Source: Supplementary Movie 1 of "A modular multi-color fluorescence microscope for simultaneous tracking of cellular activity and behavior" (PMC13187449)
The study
The authors build a low-cost epifluorescence microscope from commercial parts, with its own software (GlowTracker), to follow small moving animals. A motorized stage moves the camera and illumination while the sample stays still.

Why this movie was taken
It is a screen recording of the software in single-color fluorescence mode. The central panel is the live grayscale camera image with a red box; stage and camera controls are at left, settings and hardware status at right, record buttons and the Autofocus, Tracking and Tracking Overlay switches below. The interface can show a bounding box for identifying tracked objects and an overlay of the object-detection mask. Stage position (mm) and a frame counter are printed. The displayed camera settings are 59000 µs exposure and 14.96 fps; there is no elapsed-time clock or scale bar. The legend does not name the animal or label; the paper's single-color example is C. elegans with GCaMP8f in the pharyngeal muscle, so that is likely but unconfirmed here.

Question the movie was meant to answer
How do the live image, the overlay and the stage readout behave as the user operates the tracking controls?

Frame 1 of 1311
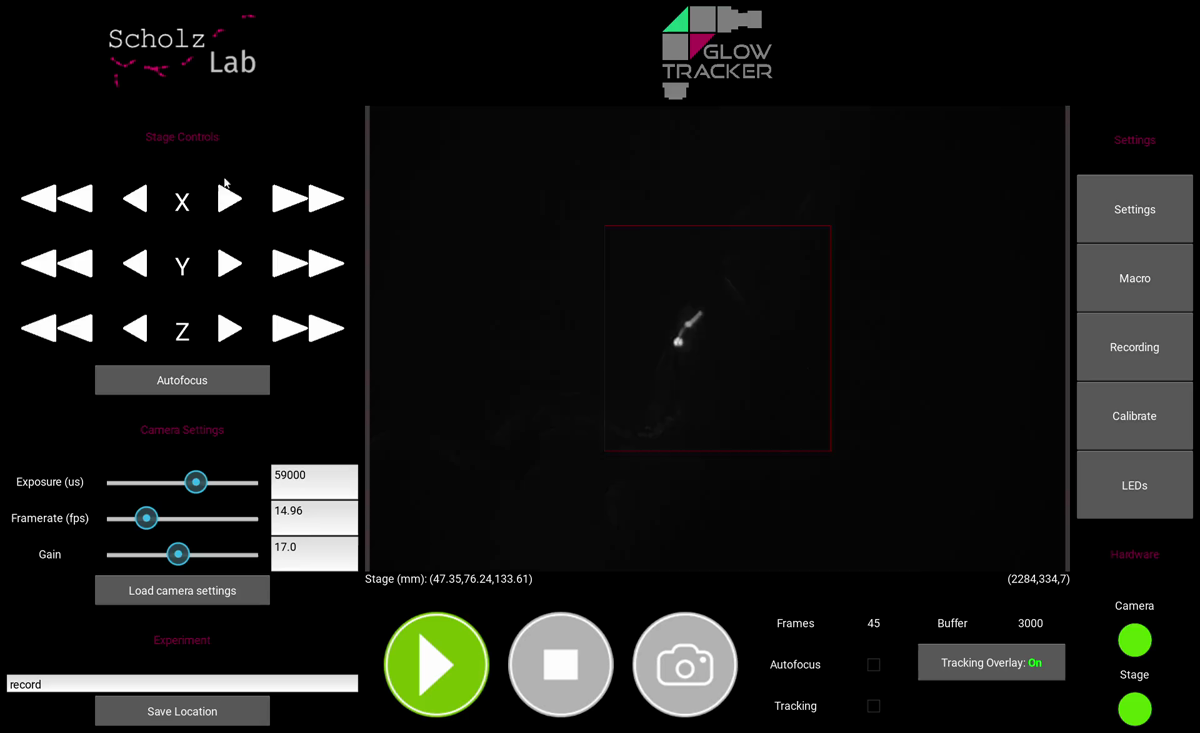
The glowing structure is almost certainly the pharynx of a C. elegans, the muscular tube that sucks in bacteria, grinds them and passes them to the gut. Its outline gives it away: a rod-like procorpus ends in a small swelling, the metacorpus, then a thinner, dimmer isthmus leads to a rounded, two-lobed terminal bulb that houses the grinder. The nose therefore points away from the terminal bulb, and the faint trace behind the bulb is probably the trunk.

In feeding worms, action potentials admit calcium into these muscles, and corpus and terminal bulb contract almost together, up to four or five times a second on food. If the label is GCaMP8f, as in the paper's example, brightness would report that calcium, although the bulb's greater brightness here could equally reflect its thicker muscle or more sensor. At about 15 frames per second, fast pumps would be sampled only three or four times each, and one frame cannot show whether the animal is pumping.

The pharynx bends at the metacorpus and isthmus, consistent with a head bend during crawling. The worm lies within the central box with Tracking and Autofocus off, so the test ahead is whether the stage can follow this compact muscle signal as its owner moves.

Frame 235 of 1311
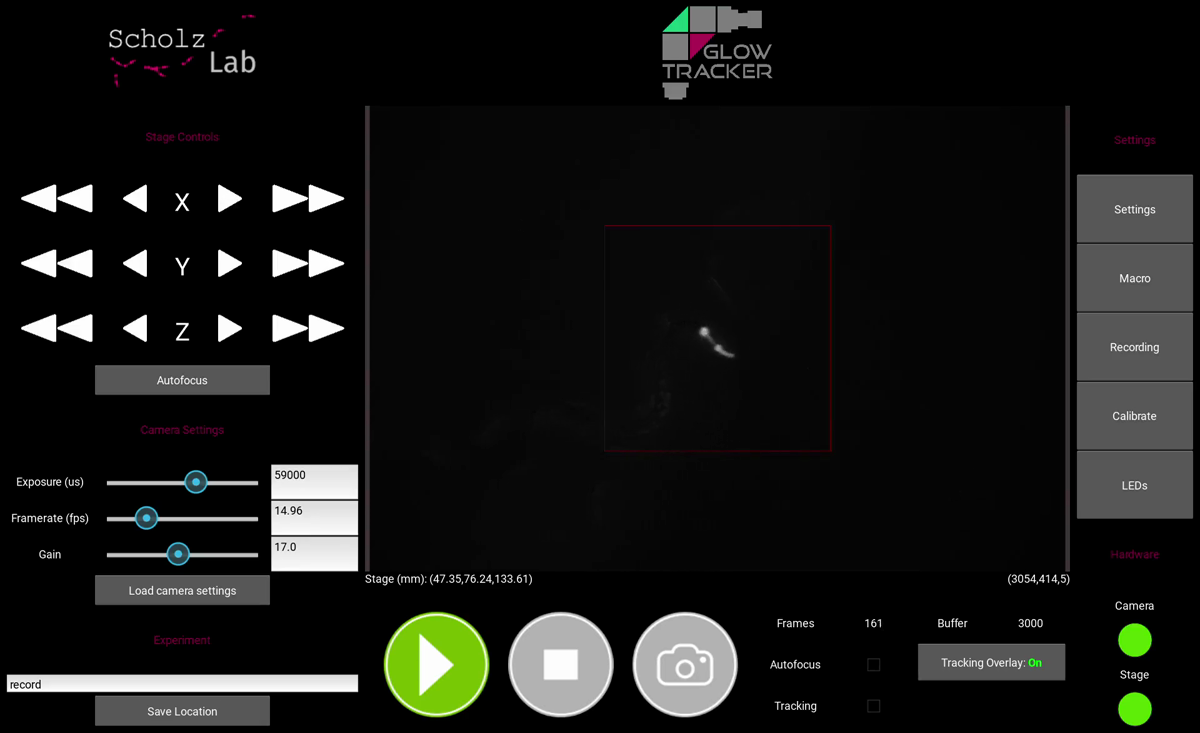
The worm is crawling forward and steering its head through a sharp turn. Tracking is off, and a faint background streak, probably fixed in the substrate, stays put until the last moment, so nearly all the motion is the animal's own. In about the final 0.2 s the whole scene slides by a third of a pharynx length while the readout still says 76.24 mm, so the stage has just started to move and its display lags. By the camera counter (116 frames at 14.96 fps) the interval lasts about 8 s.

The nose first flicks briefly one way while the terminal bulb slips back slightly, then sweeps through a deep bend the other way. Over the last 4 s the bulb advances about one pharynx length and passes through spots the metacorpus occupied 1.5 to 2 s earlier. The body is thus following the path the head set, as in crawling worms generally. By the end the nose curves back the opposite way, probably starting the next undulation.

The pharynx is probably bent passively by the surrounding body-wall muscles, which head motor neurons contract on one side at a time. The faint granular patch behind also shifts forward, fitting autofluorescent gut in the trunk. The bulb's lobes blur, probably through focus or tilt: total pharyngeal fluorescence drifts by only a few percent and shows no fast pulses of a tenth or more, so pumping-linked calcium flashes are not evident.

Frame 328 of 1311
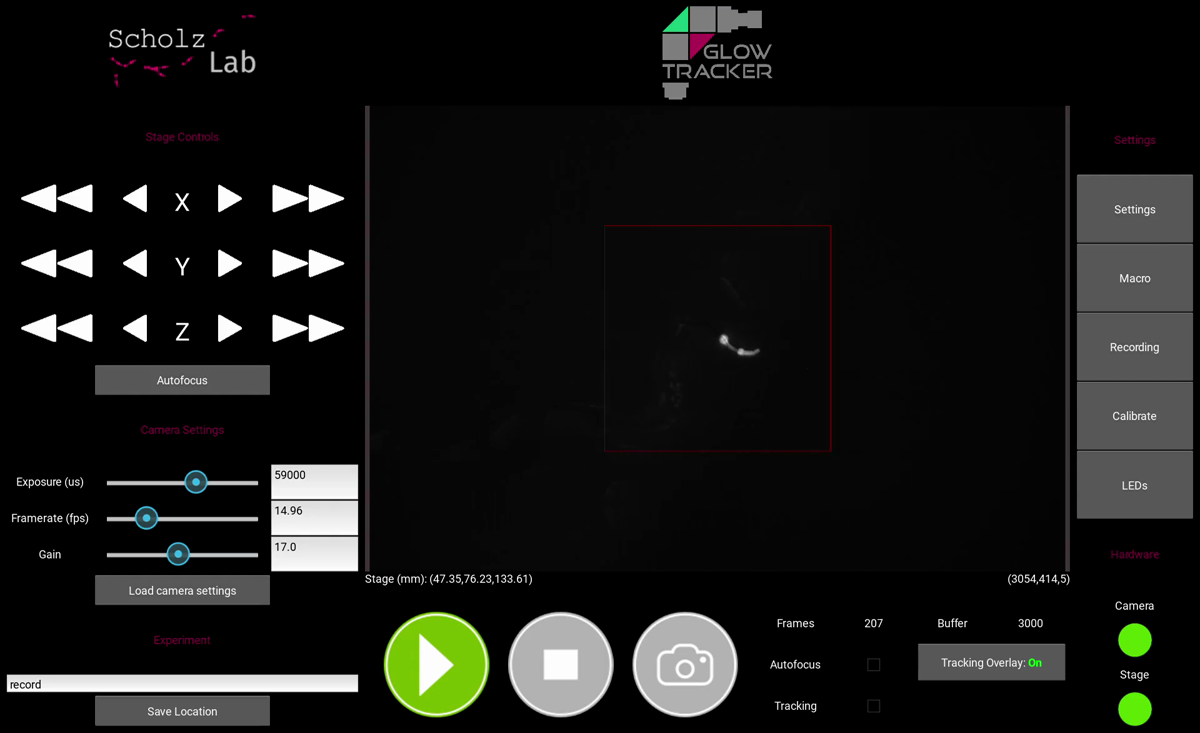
The worm keeps swinging its head from side to side as it creeps forward, but most of its shift across the view is now stage motion. The Y readout drops from 76.24 to 76.05 mm, rises to 76.27, then settles at 76.23; pharynx, granular gut patch and background streak shift together. Tracking is still unchecked, so an operator is probably jogging the stage by hand.

The pharynx's changing shape is the worm's own doing. Over about 3 s (46 camera frames) the procorpus first deepens its existing curve, straightens, and is bent some 30 degrees the other way by just over 1 s. It curves back to the first side within another half second, nearly straightens, and bends to that side again at the end. Head motor neurons exciting opposing muscles in turn would produce this, with one side favoured. Against the streak, the terminal bulb advances only about a third of a pharynx length, and the gut patch follows.

The bulb's lobes are crisp again at unchanged Z, so head tilt, depth or less motion blur could explain their earlier softening without any calcium change.

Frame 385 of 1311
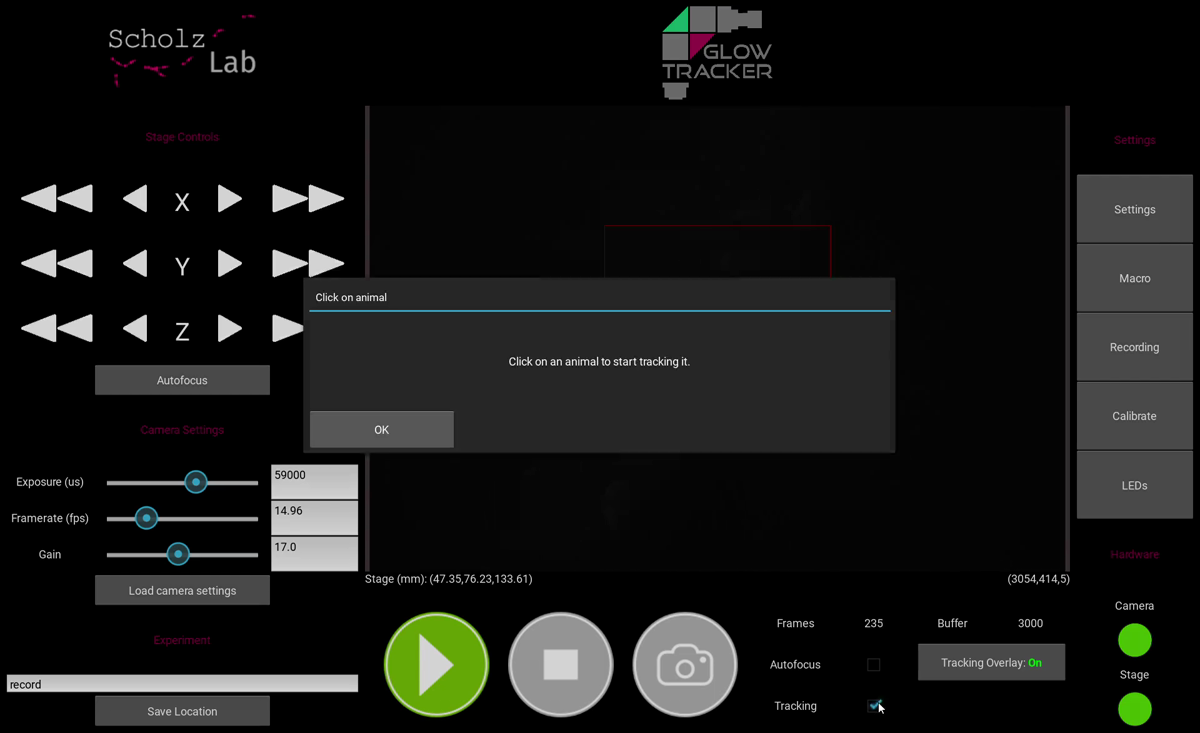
The worm is still creeping forward, in a stop-and-go way, while its head keeps swinging. In the first 0.8 s the terminal bulb advances about 0.15 of a pharynx length as the bend between isthmus and corpus deepens to nearly 60 degrees and begins to relax. The bulb then stands still for about 0.7 s while the head unbends almost straight. In the last 0.3 s before the view is covered, the head bends to the same side again and the bulb surges forward by another tenth or so. Apart from a residual stage step at the very start, the background streak is fixed, so this is the worm's own motion, probably unequal contraction of opposing neck muscles, waxing and waning. Such slow progress would fit a worm lingering on food, where dopamine signalling is known to slow crawling, but no bacteria are visible and a brief pause is equally possible.

The operator then switches Tracking on, and a prompt to click on an animal covers the pharynx. The prompt dims the whole interface, so the fainter gut patch says nothing about calcium. The stage still reads 47.35, 76.23, 133.61 mm: following has not begun, and the worm can keep moving unseen until a target is chosen.

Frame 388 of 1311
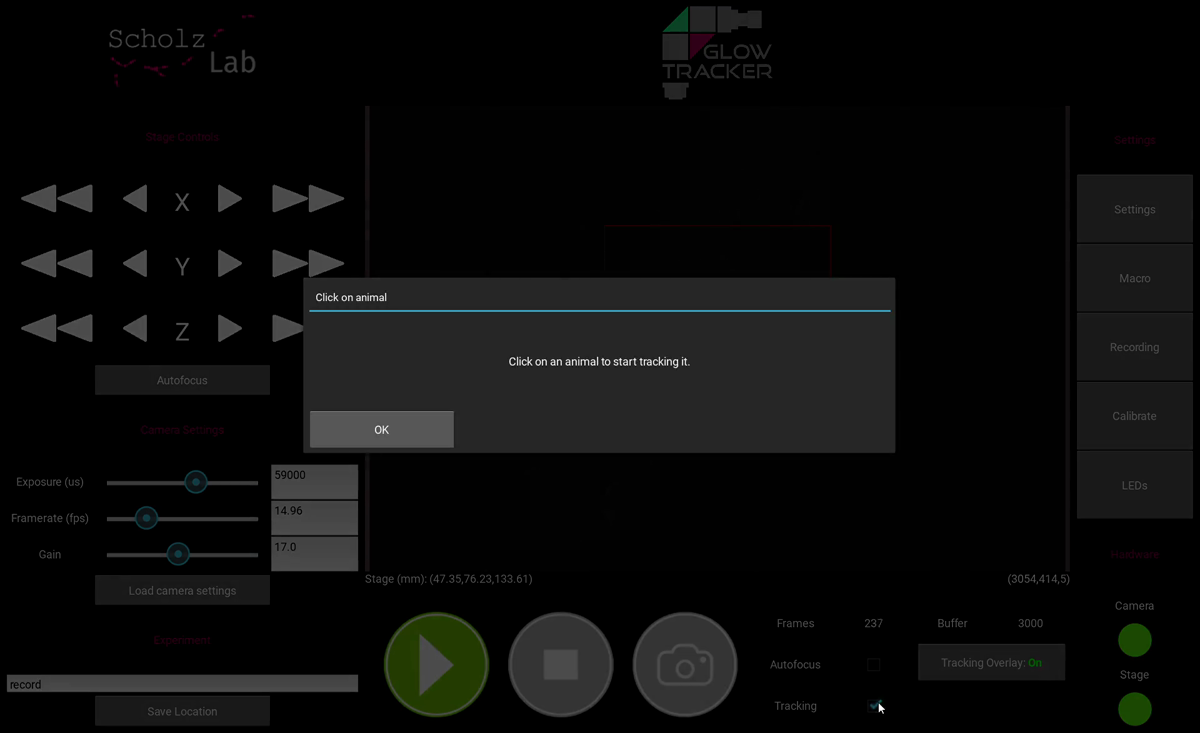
The worm shows nothing new here, because the prompt still covers its pharynx. The camera counter advances by only two frames, from 235 to 237, or about 0.13 s. At the slow creep seen just before, the worm would probably move only a percent or two of a pharynx length in that time, and even a fast-feeding worm would fit in less than one full pump.

The trace of its trunk all but disappears, but the buttons and text around it darken as well, so the interface is still fading and this is not a loss of fluorescence or calcium. The stage stays at 47.35, 76.23, 133.61 mm with the prompt unanswered, so any crawling now is uncompensated. The worm should still be close to where it was last seen when the view returns, unless the prompt stays up much longer.

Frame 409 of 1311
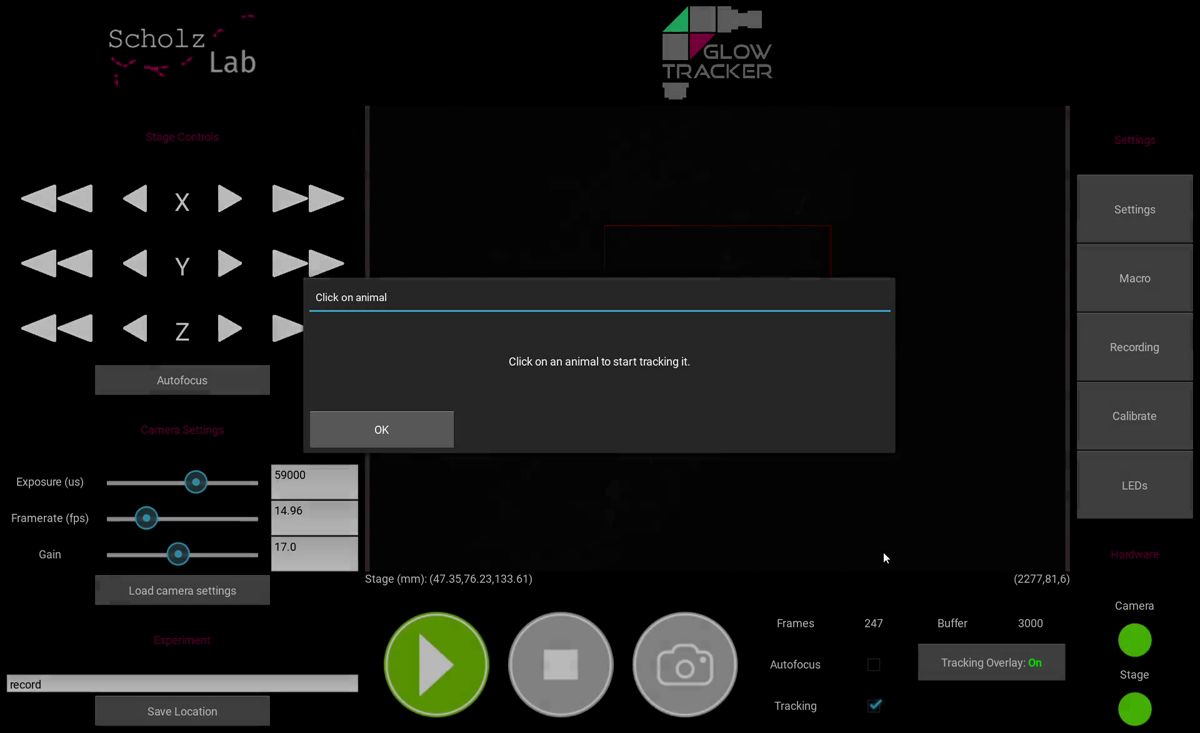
The worm's pharynx is still hidden by the prompt, so neither crawling nor pumping can be read here. The camera counter goes from 237 to 247, about 0.67 s. At its recent creep the terminal bulb would advance less than a tenth of a pharynx length, but the nose could be well into a new bend, since earlier head swings took only 1 to 2 s. A worm feeding at full rate would fit in about three pumps, all unseen.

The surroundings brighten only at the end, buttons and text included, so the prompt is probably clearing and the worm's fluorescence need not have changed. The stage stays at 47.35, 76.23, 133.61 mm although Tracking is checked, so the worm is not yet being followed. With the cursor over an empty part of the view, the readout's third number, probably pixel intensity, is only 6 to 7. Such a dark background should help the tracker separate the pharynx.

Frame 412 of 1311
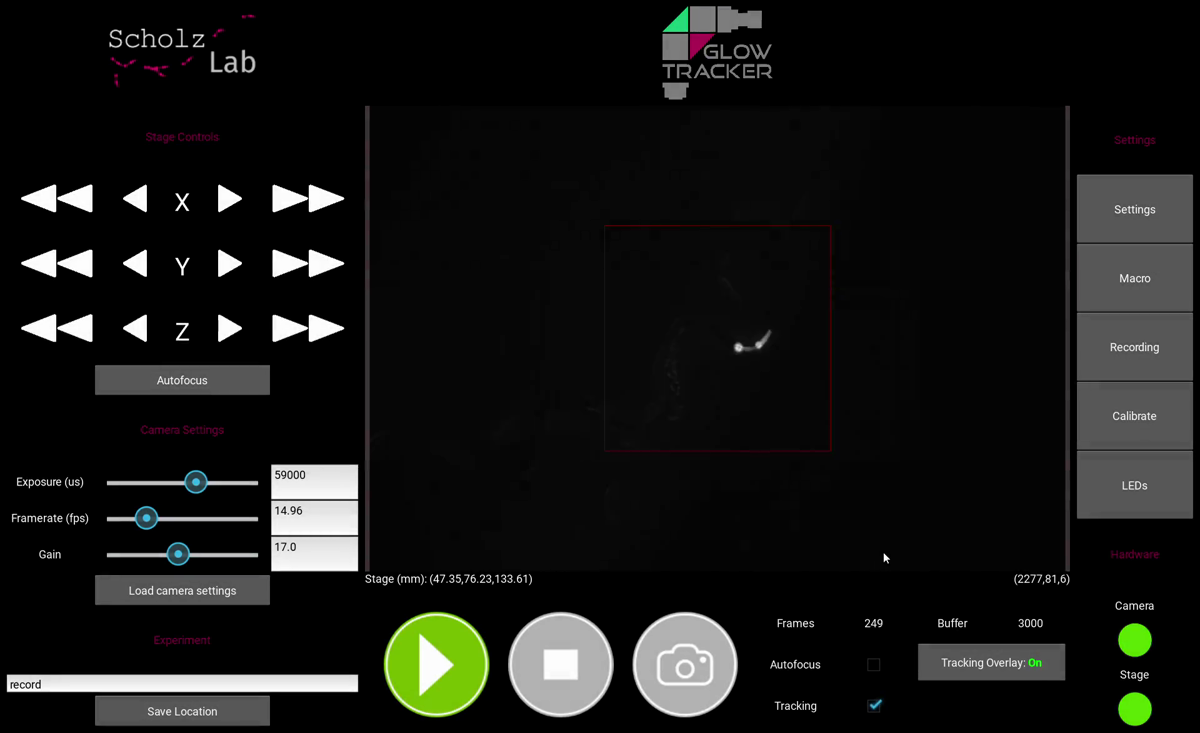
The worm reappears as the prompt clears, with its head still inside the central box. In the roughly 0.9 s (14 camera frames) since the prompt covered it, the terminal bulb has advanced about 0.15 of a pharynx length against the fixed background streak, so the slow forward crawl continued unseen. The isthmus has turned by nearly 20 degrees. The pharynx bends by roughly 45 degrees at the metacorpus, to the same side and by about the same amount as when last visible, so opposing neck muscles are still unequally contracted; whether the bend persisted or relaxed and returned was hidden.

The terminal bulb and metacorpus are sharply resolved, and the granular trunk patch returns with the interface brightness, confirming that its disappearance was not a loss of fluorescence. The patch begins more than a pharynx length from the bulb, although the gut normally starts right behind it, so calling it gut should stay tentative: the anterior gut may be too dim or out of focus.

Two camera frames since the last view cannot reveal pumping. No animal has been clicked, so following has still not begun.

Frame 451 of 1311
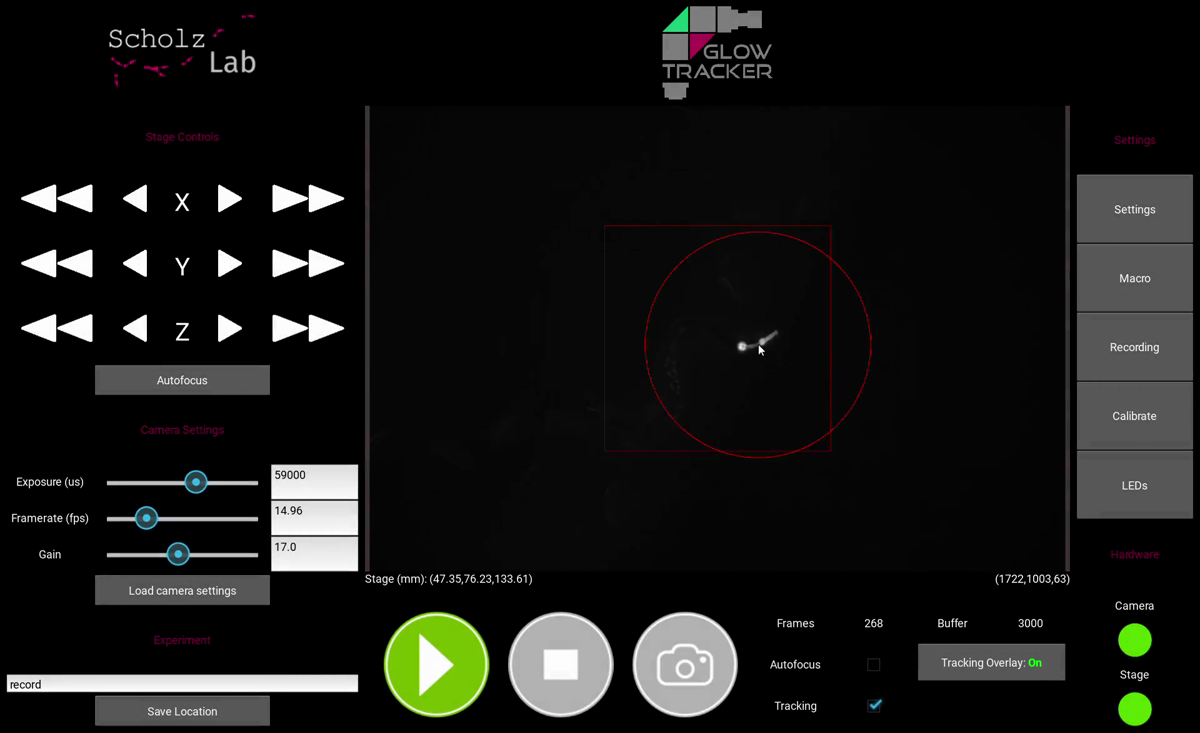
The worm is now mostly swinging its nose while its body nearly stays put, a pattern that resembles C. elegans foraging. In about 1.3 s (19 camera frames) the procorpus unbends, bends back to the same side, then unbends again, each swing taking roughly 0.4 s. The terminal bulb shifts by less than about a tenth of a pharynx length, and the faint trunk patch barely moves. Anterior head muscles are therefore probably contracting and relaxing largely independently of the body wave; in other work, RMD motor neurons help drive such nose movements. At this pace, the bend seen when the prompt cleared could easily have been new.

The operator's click places a circle around the metacorpus, presumably selecting the pharynx. The third readout rises from 6–9 to 63 there, supporting its reading as intensity and confirming strong contrast for detection, but not calcium activity. The stage is unchanged, so following has yet to be shown, and pumping remains unresolved.

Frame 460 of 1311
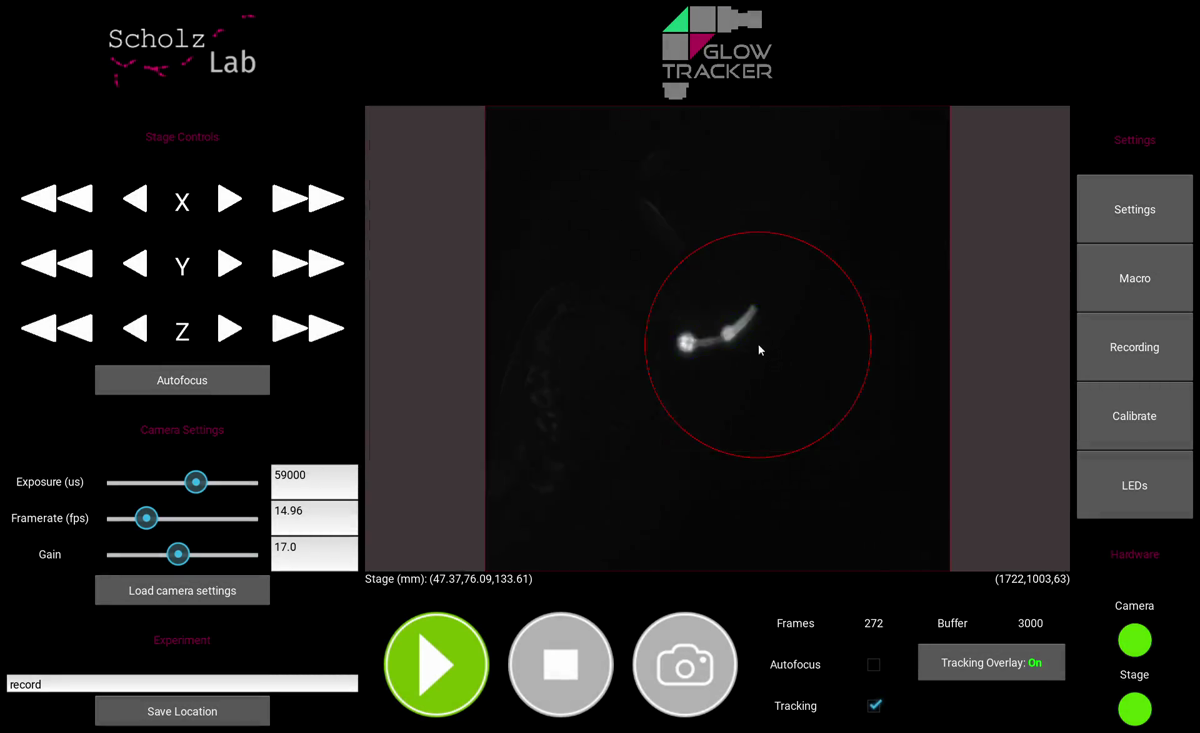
The worm hardly travels in this interval; it is the microscope that moves, bringing the pharynx to the centre of view in the first automatic correction after the click. In about 0.27 s (four camera frames) the stage goes from 47.35, 76.23 to 47.37, 76.09 mm, and the terminal bulb, trunk patch and streak all shift together. The view has also been cropped to the box and enlarged about twofold, so the pharynx's larger size is not growth or stretch.

The 0.14 mm move carries the pharynx roughly one pharynx length, close to the 0.15 mm known for adult C. elegans, which strengthens the identification.

The worm's own action is a small nose swing: the procorpus bends about 10 degrees further relative to the isthmus, probably as head muscles on the bent side shorten, continuing the foraging-like movement. The lobes of the bulb are easier to see when enlarged, but four frames cover about one fast pump at most, so calcium activity stays unresolved.

